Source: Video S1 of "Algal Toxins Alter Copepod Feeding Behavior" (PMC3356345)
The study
The authors use high-speed in-line digital holographic cinematography to follow free-swimming wild female copepods, Acartia tonsa, in seawater with no prey, with a nutritious alga (Storeatula major), or with toxic and non-toxic strains of the dinoflagellates Karenia brevis and Karlodinium veneficum, alone or mixed. They record the timing and duration of each behaviour.

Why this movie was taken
It is a sample for the catalogue of behaviours, which comprises free drifting, feeding appendage beating, hopping and escape reaction. It is a single greyscale panel of reconstructed holograms under 632.8 nm laser light, with no stain or fluorescent marker; ring patterns are typical of holography. The large dark body is the copepod. The paper names first antennae, pereiopods and feeding appendages near the mouth, but nothing is labelled here. The diet is not stated. Recordings were made at 250 frames per second (4 ms apart); whether the file keeps every frame is not stated. Close-up recordings had 4.1 µm per pixel, probably but not certainly used here. No scale bar or clock.

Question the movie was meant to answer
Which parts of the copepod move, in what manner, and does anything in the surrounding water move with them?

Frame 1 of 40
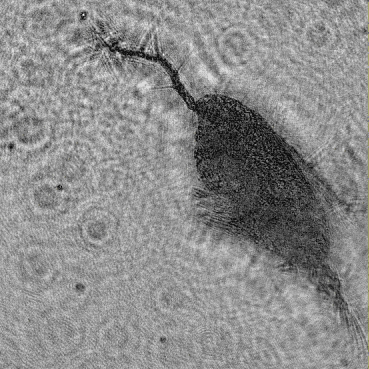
This female *Acartia tonsa*, an animal about 1 mm long in other work, is poised in open water with a first antenna held out from her head, so she is not in the folded posture typical of an escape jump. That antenna carries fine bristles (setae), which in copepods sense water movement and chemicals. A fainter strand along the opposite side of the trunk may be the other antenna, out of focus.

Behind the head, on the ventral side, the feeding appendages lie gathered: their long setae slope tailward in a loose bundle, and only the tips clear the trunk. In *Acartia*, beating these limbs draws in water and food, while the animal often sinks between bouts. The pereiopods, which power hops and escapes by striking backward in sequence, are probably folded beneath the rear trunk, where short setal tips project. The narrow urosome trails behind with its tail setae.

Small particles around her, some sharp and some ringed because they lie at other depths, can act as flow tracers; nothing shows whether they are algae. The study asks how prey and toxins alter the timing of these behaviours. The gathered setae fit rest or a pause between strokes, and a single frame cannot separate these.

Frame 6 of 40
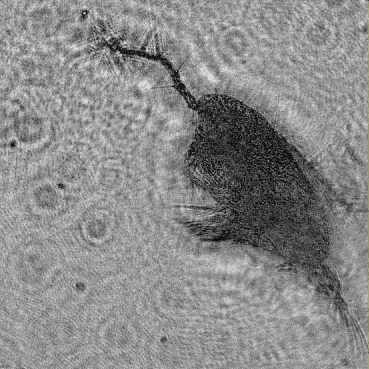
The copepod has switched from rest to active movement of her feeding appendages. For most of the interval they stay still; the setae then begin to separate, and in the last step they swing out sharply. A rear bundle now projects ventrally, well beyond its earlier reach, while a forward group bulges outward near the mouth, opening a gap between them. The rear bundle is probably the second maxillae, whose long setae in *Acartia* fling apart to draw in water and then close to retain food.

The extended first antenna, the tips of the presumed pereiopods and the urosome hold their posture, so this is not a hop or an escape. It is probably the first stroke of a feeding bout, though repetition is still needed to show beating. Nearby particles shift only slightly relative to her, and this drift was already under way before the stroke, so no feeding current is evident yet. While her limbs rest, her trunk slips very slightly tailward past most distant particles, as a drifting or slowly sinking animal would.

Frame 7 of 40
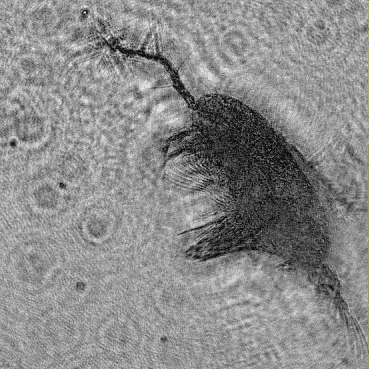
The copepod is opening her feeding apparatus wide. Limbs near the mouth, previously folded against the head, swing out ventrally as jointed shafts bearing a fan of fine, curved setae. The rear bundle sweeps tailward, so the two groups part and enlarge the space between them. The forward limbs are probably second antennae or mouthpart palps, and the rear ones second maxillae. The rear bundle's base sits far enough back that pereiopods are not excluded, but their power stroke should drive her forward, and her trunk barely moves.

Opposed muscle-driven swings like these would probably lower the pressure between the limbs and pull water toward the mouth. The particle nearest her ventral side edges toward her slightly more than the others do, which could hint at inflow but is too small to establish it. Her first antenna stays extended, and no return stroke has appeared yet, so rhythmic beating is still unproven.

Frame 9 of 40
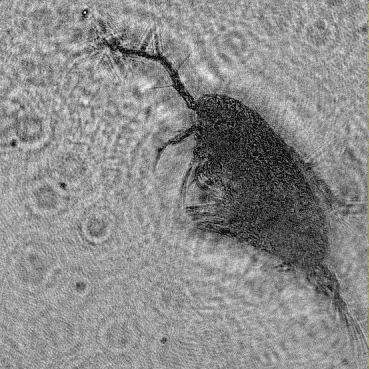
The copepod now makes the closing half of the stroke, drawing her feeding appendages back together over the mouth. The rear bundle reverses, swinging headward and folding against the trunk. The fine setal fan ahead of it curls inward, while longer setae arch tailward until they nearly meet the rear bundle, so the open gap becomes a small enclosed space. This fits a fling and close, in which the setae would probably squeeze out water and retain any food, though no capture is visible.

The jointed limb just behind the first antenna follows its own phase: it swings further headward while the others already close, then returns tailward. Its position favours a second antenna, and the offset suggests the limbs are driven in sequence.

The trunk moves only a few micrometres through both halves of the stroke, which weakens the pereiopod alternative for the rear bundle. The nearest ventral particle keeps edging toward her, faster than it did at rest, so the hint of inflow persists but stays close to the limit of what can be measured. One open-close cycle is now seen; a second would establish beating.

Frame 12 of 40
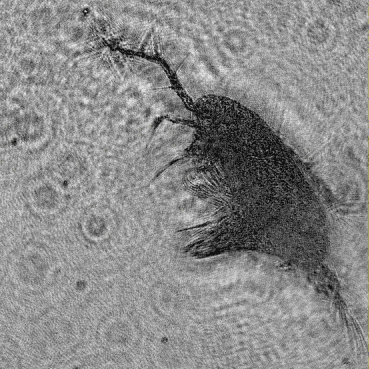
The copepod has started a second opening stroke, and this repetition now supports feeding appendage beating rather than a single fling. The presumed second antenna first finishes its tailward swing, folding close to the head, then turns outward and headward. A second shaft emerges with it but stays farther back as the two separate; it could be a mandibular palp or the other antenna of the pair. Behind them the curved setae spread again, while the rear bundle swings tailward, reopening the space near the mouth.

The opening recurs about five frames after the first, so if every frame was kept, one cycle lasts roughly 20 ms (about 50 beats per second), within the 30-70 per second reported for planktonic copepods (PMC6882890). Such fast, repeated strokes probably renew the water near the mouth. The nearest ventral particle continues to edge toward her slightly more than the others, which favours inflow. Her first antenna stays extended and her trunk shifts only slightly, with no propulsive jump.

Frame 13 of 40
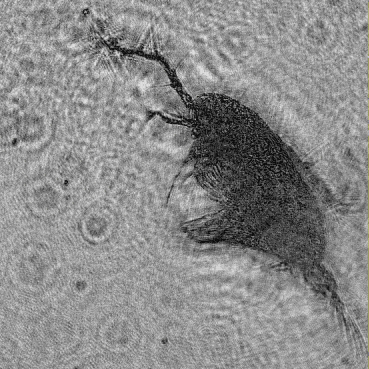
The copepod has begun closing her feeding appendages for a second time, so the return stroke now repeats as well as the opening, strengthening the case for beating. The rear bundle, probably the second maxillae, swings headward and gathers its setae into a tighter wedge, while the curved fan ahead of it draws in against the body. The second shaft arcs tailward, helping to enclose the space between the two groups.

The presumed second antenna instead straightens and reaches further headward, repeating the phase offset of the first cycle. This probably reflects patterned motor output that drives the limbs in sequence. Because the second shaft moves opposite to that antenna, a mandibular palp or other mouthpart now seems likelier than its partner.

The trunk slips headward and the rear trunk tilts ventrally. The presumed second antenna is still going headward, so it cannot supply this push; the tailward-sweeping second shaft is a likelier source. The particle opposite the mouth makes its largest advance so far, well beyond the background drift, so water moves toward her during closing too. It is still far from the mouth, and no capture is visible. The first antenna stays extended, with no jump.

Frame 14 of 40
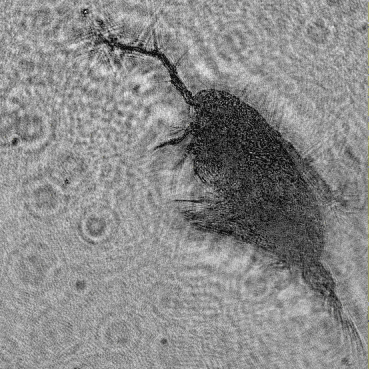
The copepod is finishing her second closing stroke, and the forward limb now joins it. The presumed second antenna, which was still reaching headward while the others closed, swings sharply tailward and splays short setae near its base. This repeats its delayed return in the first cycle and supports a stable, sequenced rhythm. The second shaft's long arching tip has withdrawn, leaving a shorter, fainter limb near the mouth.

The rear bundle swings further headward and lies closer to the curved fan, narrowing the space between them. Its setae are less tightly gathered, and one straight shaft stands apart on its headward side. This is probably the bundle's leading seta, because it swung tailward with the bundle in both earlier openings. Reopening has not clearly begun.

The head and trunk shift headward relative to nearby particles by about 10 µm, as a tailward push by the antenna could cause. The first antenna stays extended, so this is not an escape. The nearest ventral particle advances again, though less than in the previous step, and it blurs here, so its position is less certain. Inflow during closing is supported but not settled.

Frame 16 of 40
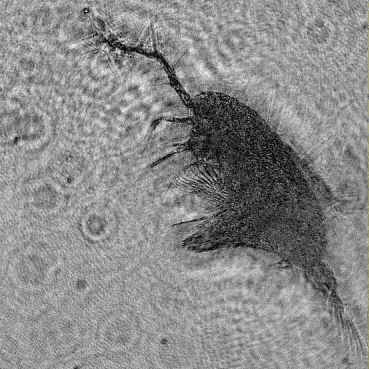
The copepod begins a third opening stroke, so feeding appendage beating is now sustained. The openings recur four to five frames apart, or about 16–20 ms per cycle if every frame was kept. The curved fan, folded against her body, spreads ventrally first, while the rear bundle swings tailward more gradually and ends clearly set off from the trunk behind it.

Near the head, the forward limbs first lie close together, one arching tailward; they then part, with the presumed second antenna reaching headward and the second shaft trailing. This sequence matches the second opening, as expected if rhythmic motor output holds the limbs in a fixed order.

The head slips tailward, reversing part of its earlier headward shift, probably recoil as the forward limbs recover. The small particle opposite the mouth moves toward her at roughly 2 mm/s if the close-up scale applies, far more than its neighbours. Because it also advanced during closing, this favours a sustained inflow rather than one limited to opening, though entry is not seen. Her first antenna stays extended.

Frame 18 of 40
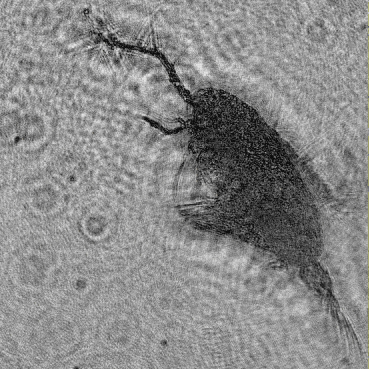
The copepod completes a third closing stroke, and the closure runs in sequence. The curved fan folds against the body first, while the rear bundle stays tailward and only gathers its setae. The bundle then swings headward, and the second shaft's long setae arch tailward until they almost reach it, again enclosing the space near the mouth.

The presumed second antenna reaches furthest headward as the fan folds, then starts back. Its base now bends tailward while its tip still points headward, as expected if water drag, or delayed flexing at a joint, makes the tip lag. The head and trunk begin to slip headward, and the rear trunk tilts ventrally, while that antenna still reaches headward and the second shaft sweeps tailward; the slip doubles once the antenna starts back. Both forward limbs therefore probably push her in turn.

The small particle opposite the mouth keeps approaching through this closure, supporting a sustained inflow; the sweeping shaft or a carried-over current could maintain it. Part of the narrowing gap comes from her own ventral shift. No capture is visible, and the first antenna stays extended.

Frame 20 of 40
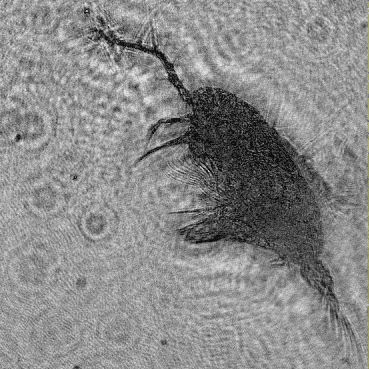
The copepod finishes her third closing stroke and goes straight into a fourth opening. The presumed second antenna first whips tailward and folds near the head, while the second shaft's long setae withdraw from the rear bundle. Both forward limbs then extend again, the antenna still arched and the second shaft straight. The curved fan spreads ventrally as the rear bundle swings tailward and loosens.

Openings still recur every four to five frames, roughly 16–20 ms if none were dropped, so the motor rhythm appears steady. The straight shaft seen after the second closure reappears on the bundle's headward side and swings tailward along with it, as the bundle's leading seta would.

The small particle opposite the mouth keeps approaching through the tailward swing and reopening, outpacing its neighbours, while her trunk barely shifts. This favours a sustained local feeding current over inflow limited to opening. No capture is visible, and the first antenna stays extended.

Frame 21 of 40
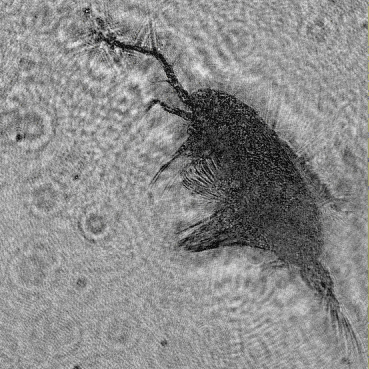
The copepod's fourth stroke is passing from opening to closing, with her limbs turning over one after another. The curved fan has already begun to fold, its setae shorter in reach and gathered against her body, while the rear bundle still swings slightly tailward to its widest position. The fan also led the third closure, so this order is probably set by her motor rhythm.

The two forward limbs again part in opposite directions: the presumed second antenna swings headward with its tip bent back, as drag or a flexed joint would cause, while the second shaft sweeps tailward over the fan. The head slips tailward by about 10 µm, repeating the recoil seen with earlier recovery strokes.

The straight shaft swings tailward until it lies nearly against the bundle's headward edge, which further supports its reading as a leading seta. The small particle opposite the mouth advances again, while one farther out only continues the slow drift it has shown throughout, so the current still appears local. No capture is visible.

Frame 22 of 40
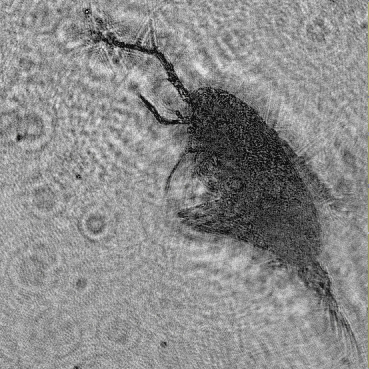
The copepod carries her fourth stroke into full closure, and the limb order matches the third: the curved fan is already folded against her body as the rear bundle swings headward and gathers its setae. The second shaft arches tailward over the gap, its tip approaching the bundle, so the space near the mouth is again partly enclosed.

The presumed second antenna has begun its return, with its base bent tailward while its tip points headward. One frame earlier the bend was the other way, so the tip lags in both directions. This fits a flexible limb bent by water drag, although active joint flexing remains possible. At this small scale, where viscosity matters, different limb shapes on the two strokes could help produce net flow.

The head slips headward and the urosome tilts ventrally, again consistent with recoil from the tailward-moving forward limbs. The small particle opposite the mouth makes one of its largest advances while the farther one keeps its slow drift, so the current is again local and does not weaken on closing. No capture is visible.

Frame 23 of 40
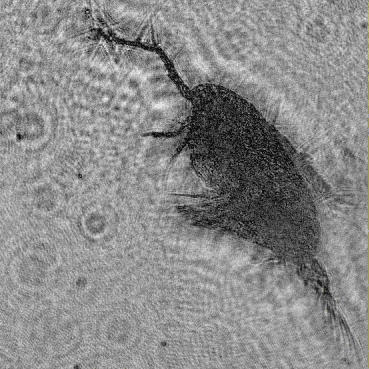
The copepod is delivering the tailward stroke of her presumed second antenna, the last limb to return in this fourth cycle. It was bent headward; now the whole limb has swung tailward and nearly straightened, with its tip pointing ventrally, so the lagging tip is catching up. The second shaft is already recovering headward, its long arching tip withdrawn, and the two limbs converge. This matches the late phase of the second closure and suggests that the motor rhythm keeps their opposition stable.

The curved fan stays folded as the rear bundle swings slightly further headward, probably squeezing water from between them. The straight leading seta again stands apart on the bundle's headward side. Because it recurs late in closure, it is a consistent part of the apparatus, perhaps the first seta to swing out for the next opening.

The head and first antenna move headward together, fitting recoil from the antenna's push. The small particle opposite the mouth advances again while farther ones barely move, supporting a local feeding current. No capture is visible.

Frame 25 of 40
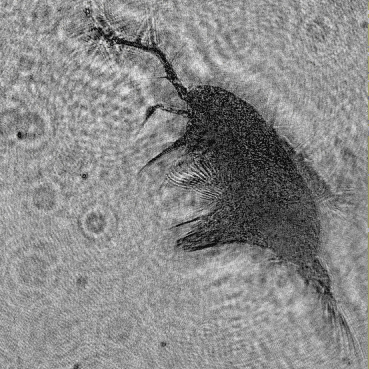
The copepod finishes her fourth stroke and drives a fifth opening, again about four frames after the last. That is roughly 16 ms, or about 60 beats per second if no frames were dropped, so the rhythm shows no sign of slowing. The curved fan leads, spreading while the rear bundle has only begun to loosen; the bundle then swings sharply tailward, widening the space near the mouth.

The presumed second antenna completes its tailward sweep beside the second shaft, then recovers headward with its tip still trailing, while that shaft straightens. The head slips ventrally and slightly tailward, fitting recoil from this recovery.

The straight leading seta moves little at first, then swings tailward with the bundle, as in earlier openings. The small particle opposite the mouth advances at both steps while neighbours barely move, and its path now bends tailward as well as toward her, as if it were being carried past the mouth by the limbs' tailward sweeps. This further supports a sustained local current. No capture is visible, and the first antenna stays extended.

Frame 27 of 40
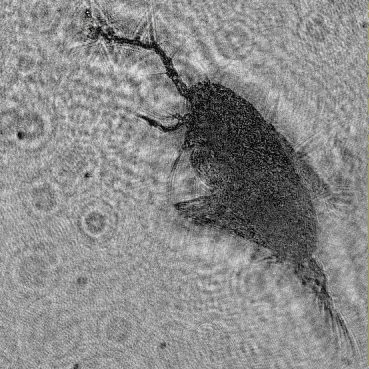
The copepod closes her feeding appendages for a fifth time, at the usual four to five frames after the last closure, so the motor rhythm is holding both its pace and its limb order. The curved fan folds first, while the rear bundle only gathers and edges headward; the bundle then swings sharply headward against the body. The second shaft sweeps tailward until its fine, bowed setae almost touch the bundle, probably limiting escape of food from the enclosed space. The straight shaft merges with the closing bundle, supporting its reading as a leading seta.

The presumed second antenna reaches furthest headward as the fan folds, then starts back with its base leading and tip lagging. The head slips headward and the urosome tilts ventrally, most strongly as that antenna starts back, again fitting recoil.

The small particle opposite the mouth advances at both steps, while its neighbours barely move. Its approach is no weaker than during the opening just before, so the current is sustained through closure, but no capture is visible.

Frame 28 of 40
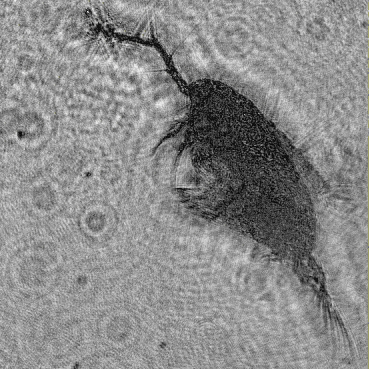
The copepod brings in her presumed second antenna with the usual last, fast tailward stroke of the fifth closure. In one frame its tip sweeps about a fifth of the trunk's length. The tip now curves tailward, so it has caught up with or passed the base; drag during this stroke alone would not bend it that way, so a joint is probably flexing actively.

The rest of the apparatus departs from the earlier cycles. At this point in the second and fourth closures the second shaft had withdrawn and the leading seta stood apart from the bundle. Here the second shaft stays arched with its fine setae reaching the bundle, the leading seta lies against the bundle's headward edge, and the bundle itself swings further headward against the folded fan. The space near the mouth therefore stays closed and shrinks, probably pressing water out between the setae, with no sign that the next opening has begun.

The head slips slightly headward, matching earlier recoil. The particle opposite the mouth still outpaces its neighbours but moves more slowly than in the previous step, so the local current persists while perhaps weakening. No capture is visible.

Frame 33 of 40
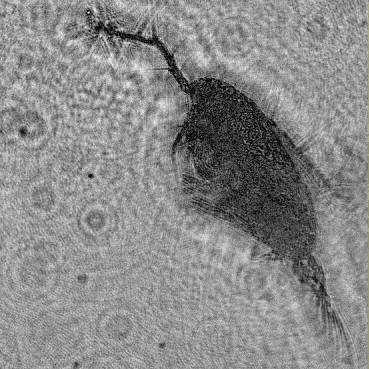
The copepod has stopped beating her feeding appendages and returned to a gathered rest posture. After five strokes at four-to-five-frame intervals, a sixth opening was due almost at once, yet none comes for five frames. Instead of recovering headward, the presumed second antenna folds inward against the head. The curved fan stays tucked in, and the rear bundle draws closer to it. Most of this folding is done within two frames, then the limbs only creep.

Stopping in the closed phase is consistent with the motor rhythm being switched off at a set point. The bout lasted about 90 ms if no frames were dropped. The cause is not visible, and no capture is seen.

The particle opposite the mouth stops approaching within about three frames, as expected when viscosity damps a current no longer driven. A farther particle drifts about as much, so the remaining motion is probably background. Her own headward advance stops over the same frames and turns into a slight tailward slip, so the beating limbs were probably what moved her. The first antenna stays extended, so she is now probably drifting freely.

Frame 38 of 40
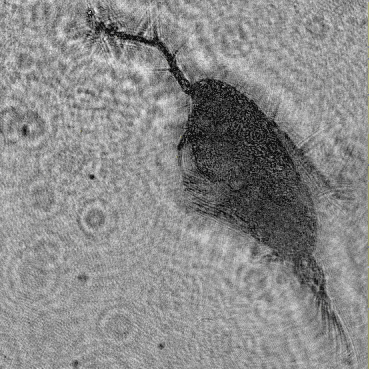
The copepod stays at rest, holding her feeding appendages closed while they settle slightly further. The presumed second antenna folds closer to the head in small, gradual steps, far slower than any stroke, and its trailing setae lie nearer the rear bundle. This creep is probably muscle tone or elastic recoil in the joints bringing the limbs to their resting position. The curved fan stays tucked in and the rear bundle barely changes.

At the earlier rhythm, at least two further openings should have occurred by now, so this is an end to the bout rather than one skipped beat. The particle opposite the mouth shifts only about as much as one well away from her, which supports the view that its earlier, faster approach was driven by the beating limbs.

Her first antenna remains extended and her urosome keeps its posture. She slips slowly tailward past the distant particles, at about 0.4 mm/s if the close-up scale and frame rate apply. That is near the 0.5 mm/s calculated for a free-sinking model copepod of about her size (PMC10336373), so slow sinking is plausible, although the movie does not mark which way is down. No hop or escape occurs; free drifting remains the best reading.

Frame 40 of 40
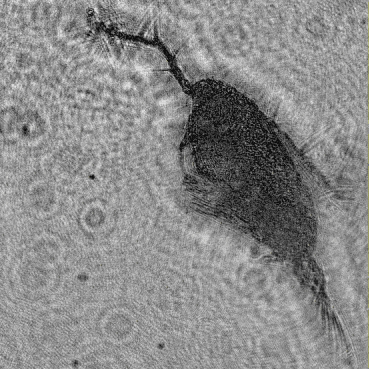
The copepod stays at rest to the end of the movie. Her presumed second antenna folds a little closer to the head, continuing the slow settling of the last interval, while the curved fan and rear bundle stay closed. The antenna has probably almost reached the position set by muscle tone and joint elasticity, with the beating rhythm still off.

The particle opposite the mouth no longer moves measurably toward her. With the limbs still, the local current has stopped, as expected at this viscous scale, which strengthens the case that beating drove the earlier approach.

She keeps slipping slowly tailward relative to the particles around her, by a few micrometres in this short interval, which fits free drifting with slow sinking. The movie thus shows one five-stroke feeding bout between rests, with the first antenna extended throughout, no hop or escape, and no visible capture. It does not show why she started or stopped.

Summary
The copepod *Acartia tonsa* generates a local current by beating her feeding appendages, and the strokes nudge her trunk slowly headward. Times assume every frame was kept (4 ms apart) and distances assume 4.1 µm per pixel. She rests with the appendages gathered until about 16 ms, then performs five open-close strokes, widest near frames 7, 12, 16, 21 and 25. The period averages 18 ms, about 55 beats per second, within the 30–70 reported for planktonic copepods (PMC6882890).

In each stroke, a curved setal fan spreads and a rear bundle, probably the second maxillae, swings tailward. The fan then folds, the bundle returns headward, and a second shaft arches over the gap. The presumed second antenna reaches headward while the others close and sweeps tailward last. This order suggests patterned motor output.

A small particle opposite the mouth approaches faster as the bout proceeds, during closing as well as opening. The last closure ends near 108 ms. The limbs then fold within a few frames and settle slowly until 156 ms, while the particle stops approaching. Before and after the bout she slips slowly tailward through the water, so she probably drifts freely and may be sinking.

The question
The movie answers the first two parts clearly and the third partly. The feeding appendages move in repeated strokes: they are gathered in frame 1, closing in 13, opening in 20, closing in 27 and at rest in 40. One first antenna stays extended, and the presumed pereiopods and urosome make no propulsive stroke, so this is feeding appendage beating between rests, without a hop or escape.

The water near the mouth probably moves too. Relative to distant particles, the nearby one moves at about 0.2 mm/s at rest, 0.6 mm/s between frames 6 and 13 and 1.7 mm/s between frames 20 and 27, and its approach ends soon after beating stops. More distant ones drift slowly throughout. However, this rests mainly on one particle, its depth is uncertain, and no capture is seen. Limb names remain tentative.

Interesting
1. The feeding current seems to build over several strokes: the particle opposite the mouth moves about three times faster between frames 20 and 27 than before frame 13. Successive strokes may add up, or the particle may simply be entering faster water. Confidence is low to moderate. Three-dimensional tracking of many particles at matched distances would separate these.

2. The copepod ratchets headward: she surges during each closing and slips partly back during each opening from the second on, gaining about 50–60 µm and tilting her rear trunk ventrally by 2–3 degrees during the bout. At rest she slips tailward at about 0.2–0.4 mm/s. The tailward sweeps of the second shaft and presumed second antenna may give net thrust and oppose sinking. Confidence is moderate to high for the motion and low for the cause. Tracking trunk and limb phase over many bouts, with the vertical marked, would test it.

3. The limbs keep a fixed order for five strokes, and the rhythm ends with them closed; at the last closure the leading seta and second shaft do not move out again as they did late in the second and fourth closures. A central pattern generator with a set stopping phase could explain this. Confidence is high for the order and low for the stopping rule, seen once. Many bouts would show whether stopping phase is consistent, and nerve or muscle recordings could test the rhythm's source.

